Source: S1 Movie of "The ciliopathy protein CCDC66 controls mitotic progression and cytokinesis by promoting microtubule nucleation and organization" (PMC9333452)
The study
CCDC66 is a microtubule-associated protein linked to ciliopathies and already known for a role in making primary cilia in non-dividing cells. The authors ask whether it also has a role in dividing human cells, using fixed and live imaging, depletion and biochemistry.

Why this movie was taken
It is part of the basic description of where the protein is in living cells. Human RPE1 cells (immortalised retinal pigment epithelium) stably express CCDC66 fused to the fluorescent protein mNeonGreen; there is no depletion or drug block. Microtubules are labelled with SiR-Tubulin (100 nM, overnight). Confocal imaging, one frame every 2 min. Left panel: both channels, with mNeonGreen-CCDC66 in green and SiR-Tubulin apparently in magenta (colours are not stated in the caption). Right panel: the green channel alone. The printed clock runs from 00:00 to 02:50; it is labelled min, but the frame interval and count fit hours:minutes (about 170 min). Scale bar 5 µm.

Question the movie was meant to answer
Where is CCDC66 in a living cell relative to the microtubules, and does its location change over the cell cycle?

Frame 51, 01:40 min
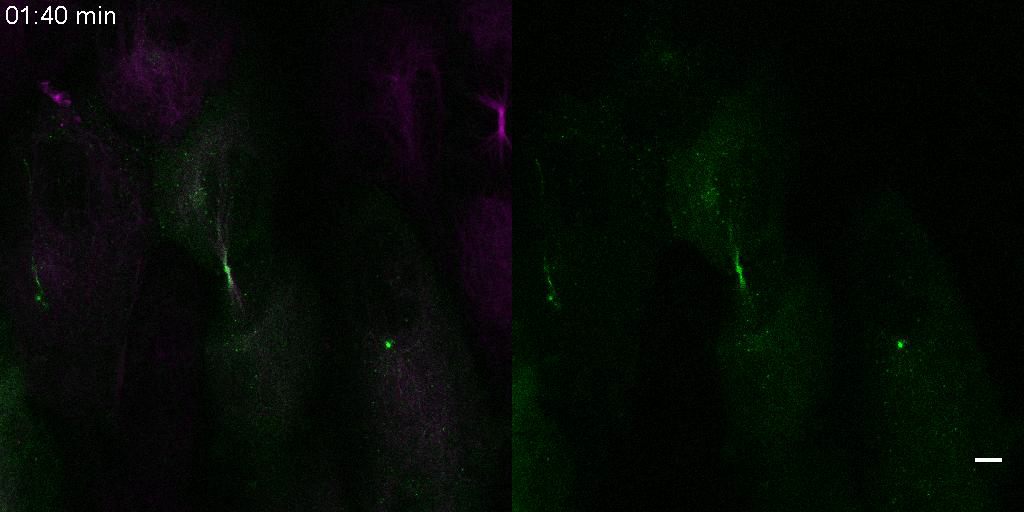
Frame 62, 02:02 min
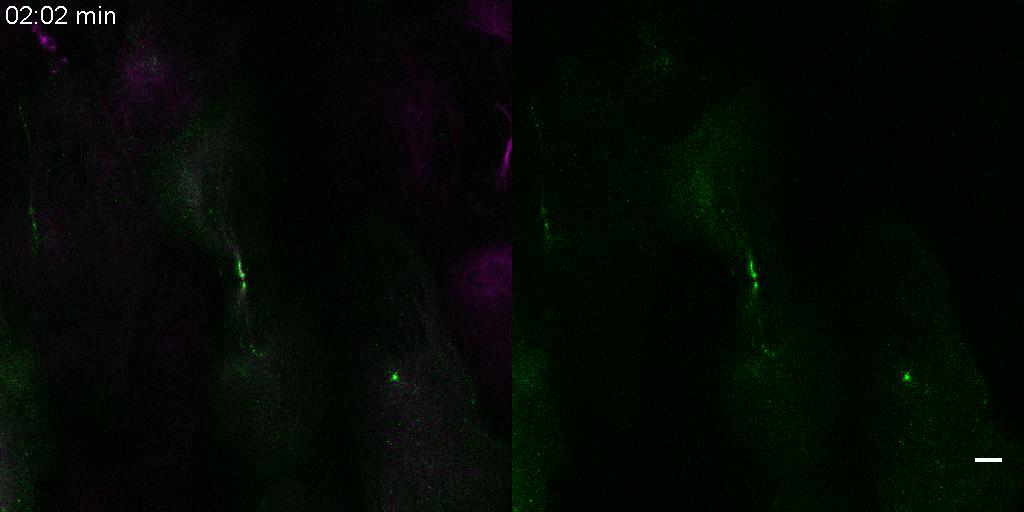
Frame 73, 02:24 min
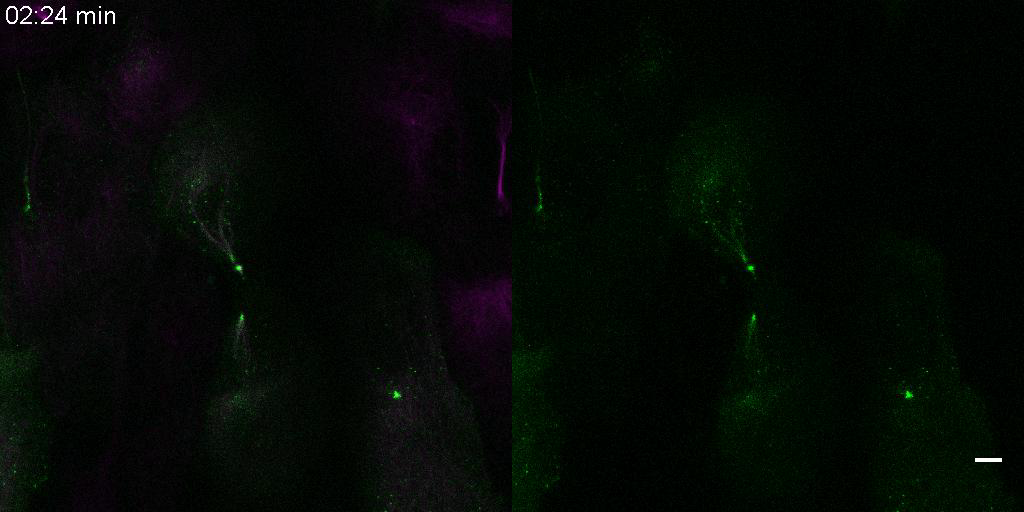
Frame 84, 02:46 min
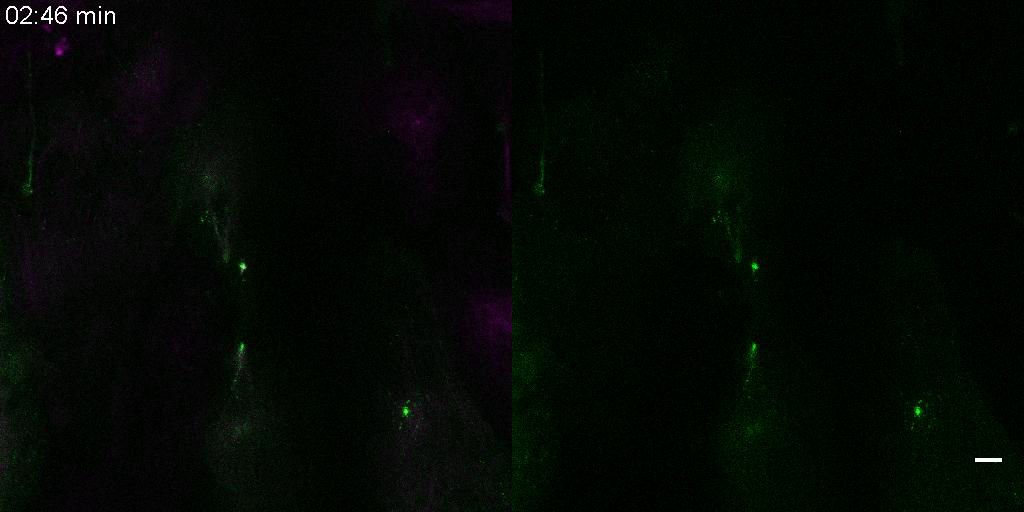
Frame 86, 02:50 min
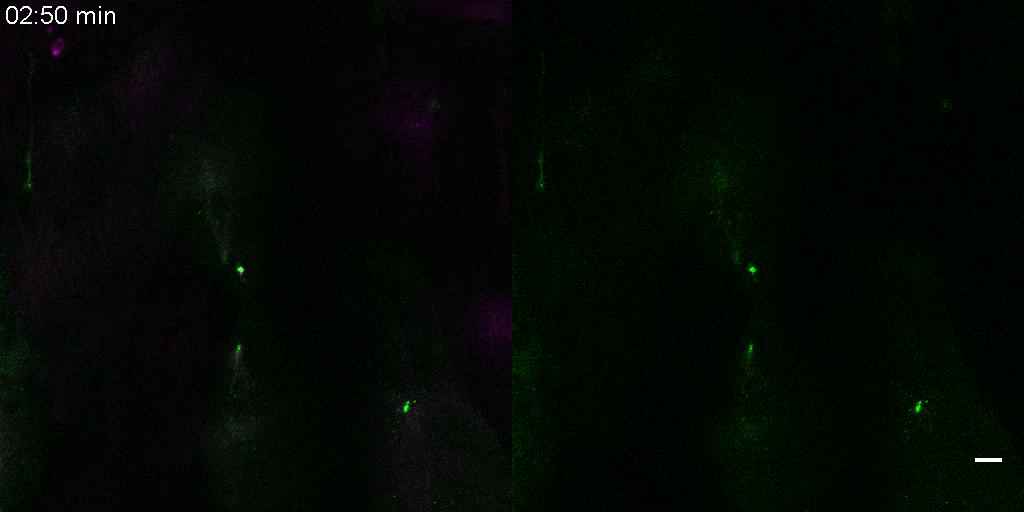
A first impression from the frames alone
CCDC66 splits into two unequal accumulations on the bridge before it parts, and the break falls in the gap. Seen: one elongated CCDC66 patch becomes a long upper patch ending in a knob plus a small lower spot about 2 µm away (from about 01:52). Tubulin is also low in the gap. The bridge parts there about 20 min later (about 02:14), and the knob ends up on the remnant. Known: microtubules are lost at secondary constrictions beside the midbody before abscission. Inference: the gap is the future cut site, and CCDC66 distribution reports local microtubule loss well before scission. Alternatively the gap is the midbody core, or CCDC66 actively marks or protects the bundle on each side.

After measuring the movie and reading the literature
Late cell bridge breaks in a CCDC66-poor gap
In one dividing human cell, the last bridge between the daughters parted at a CCDC66-poor stretch beside the presumed midbody that had been clear for about 22 minutes; this fits the known place where such bridges are cut, and the authors had already noted the outlying CCDC66 patches and put them down to expressing the tagged protein.

When human cells finish dividing, daughters stay joined by a microtubule bridge with a dense midbody at its centre, usually cut beside it at a secondary ingression. Is the late CCDC66 gap that place? The movie has no core, ESCRT or membrane marker, so identity can only be inferred.

Seen, in 1 of 1 bridge followed to parting: a knob and a lower spot become separable at about 01:38-01:40. CCDC66 between them falls from about 0.75 of the dimmer flank to 0.2-0.4, crossing one half at 01:50; separation then jumps from 2.3 to 3.6 to 5.1 um, so the bridge parts at 02:12-02:14, in the gap. Bleaching and stretching do not account for this. Tubulin is less clear: corrected for green leakage, it falls against the knob (about 0.66 to 0.29), but against the dim lower spot the dip is not robust in the last six frames.

The upper arm carries a second outer pool that the first reader merged with the knob. After the lower break a gap opens there too; the pool fades by f75, leaving an isolated knob. This favours the knob being the midbody core. In the source paper Kif23 lies between CCDC66 bands about 0.9 um apart, with pools outside; the movie gap is about 2 um. Published work places the secondary ingression 1-2 um from the midbody, often cut on both sides in turn.

The wider claim, that CCDC66 distribution reports microtubule loss, is not supported. In the single U2OS bridge, CCDC66-poor gaps exist on both sides by 108 min while tubulin crosses them. Tubulin goes on one side about 40 min later, and gap depth did not pick the side (5 frames versus 4). Separation is not seen.

The authors already describe late accumulations outside the midbody, citing these movies, not detected with endogenous staining. In a reply they report them in all late expressing cells and judge them most likely a consequence of ectopic expression. Their stills from this movie stop at 00:38. I found no mention of the gap's progression or of the break falling in it.

Conclusion: a real observation in one cell, best read as ordinary clearing on one side of the midbody, then the other, seen through tagged CCDC66. Nearest known is the SiR-tubulin study of the microtubule cut (PMC10908825); what is left is one time course. Whether CCDC66-poor zones precede cut sites at endogenous level, or CCDC66 does anything there, is untested; CHMP4B and MKLP1 markers in endogenously tagged cells would decide.

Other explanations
1. Gap is the midbody core/dark zone. For: CCDC66 flanks Kif23 in fixed cells; no core marker live. Against: those bands are about 0.9 um apart versus about 2 um here; the gap empties and parts while the compact knob survives clearing on both sides. About 15%.
2. Out-of-focus bend or thinning. For: single displayed plane; stretching contributes about 1.4x. Against: both flanks stay sharp for more than 10 frames, then separate. About 5% as sole cause.
3. Bleaching, codec or display artefact. Against for CCDC66: knob and spot stay bright. For tubulin: leakage matters and weakens the dip against the lower spot. Under 3% for the CCDC66 gap.
4. CCDC66 marks or protects the bundle. For: it bundles microtubules. Against: untested; the upper outer pool disappears with its microtubules. About 5%.
5. Outer pools are a consequence of ectopic expression. For: the authors themselves call this 'most likely', and did not detect the pools with endogenous staining. Against: none in these movies. About 65%; it limits biological meaning, not where this bridge broke.

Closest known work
Nearest: PMC9333452 (source; opened): same outer CCDC66 pools and gaps, static, without link to the cut. PMC10908825 (opened): SiR-tubulin live imaging of the microtubule cut at the secondary ingression, 1-2 um from the midbody, often on both sides in turn; same event and geometry, no CCDC66. Left as new: only the time course of tagged CCDC66 through one such break. PMC3716640 (Ccdc124; opened): different protein and question. Abstract only: PMC3841192 (katanin near the midbody), PMC4284674 (ESCRT review), PMC4901327 (X-ray tomography of abscission).

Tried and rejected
Rejected 'one patch becomes two': the upper arm has its own pool. Rejected bridge-wide bleaching or focus loss. Leakage correction: fall against the knob survives, dip against the lower spot does not at f62-67. Could not order tubulin and CCDC66 loss in S1. Depth as predictor of side: 11 of 11 frames in S1, but 5 of 10 in S2. The beaded green line at the left edge of S1 keeps gaps for many frames; low tubulin (T/G about 0.22-0.25 while bright), identity unknown; if it is an old bridge it counts against gaps predicting a prompt break. The S1 top-right division shows no visible CCDC66. Searches returned no other CCDC66 midbody study.

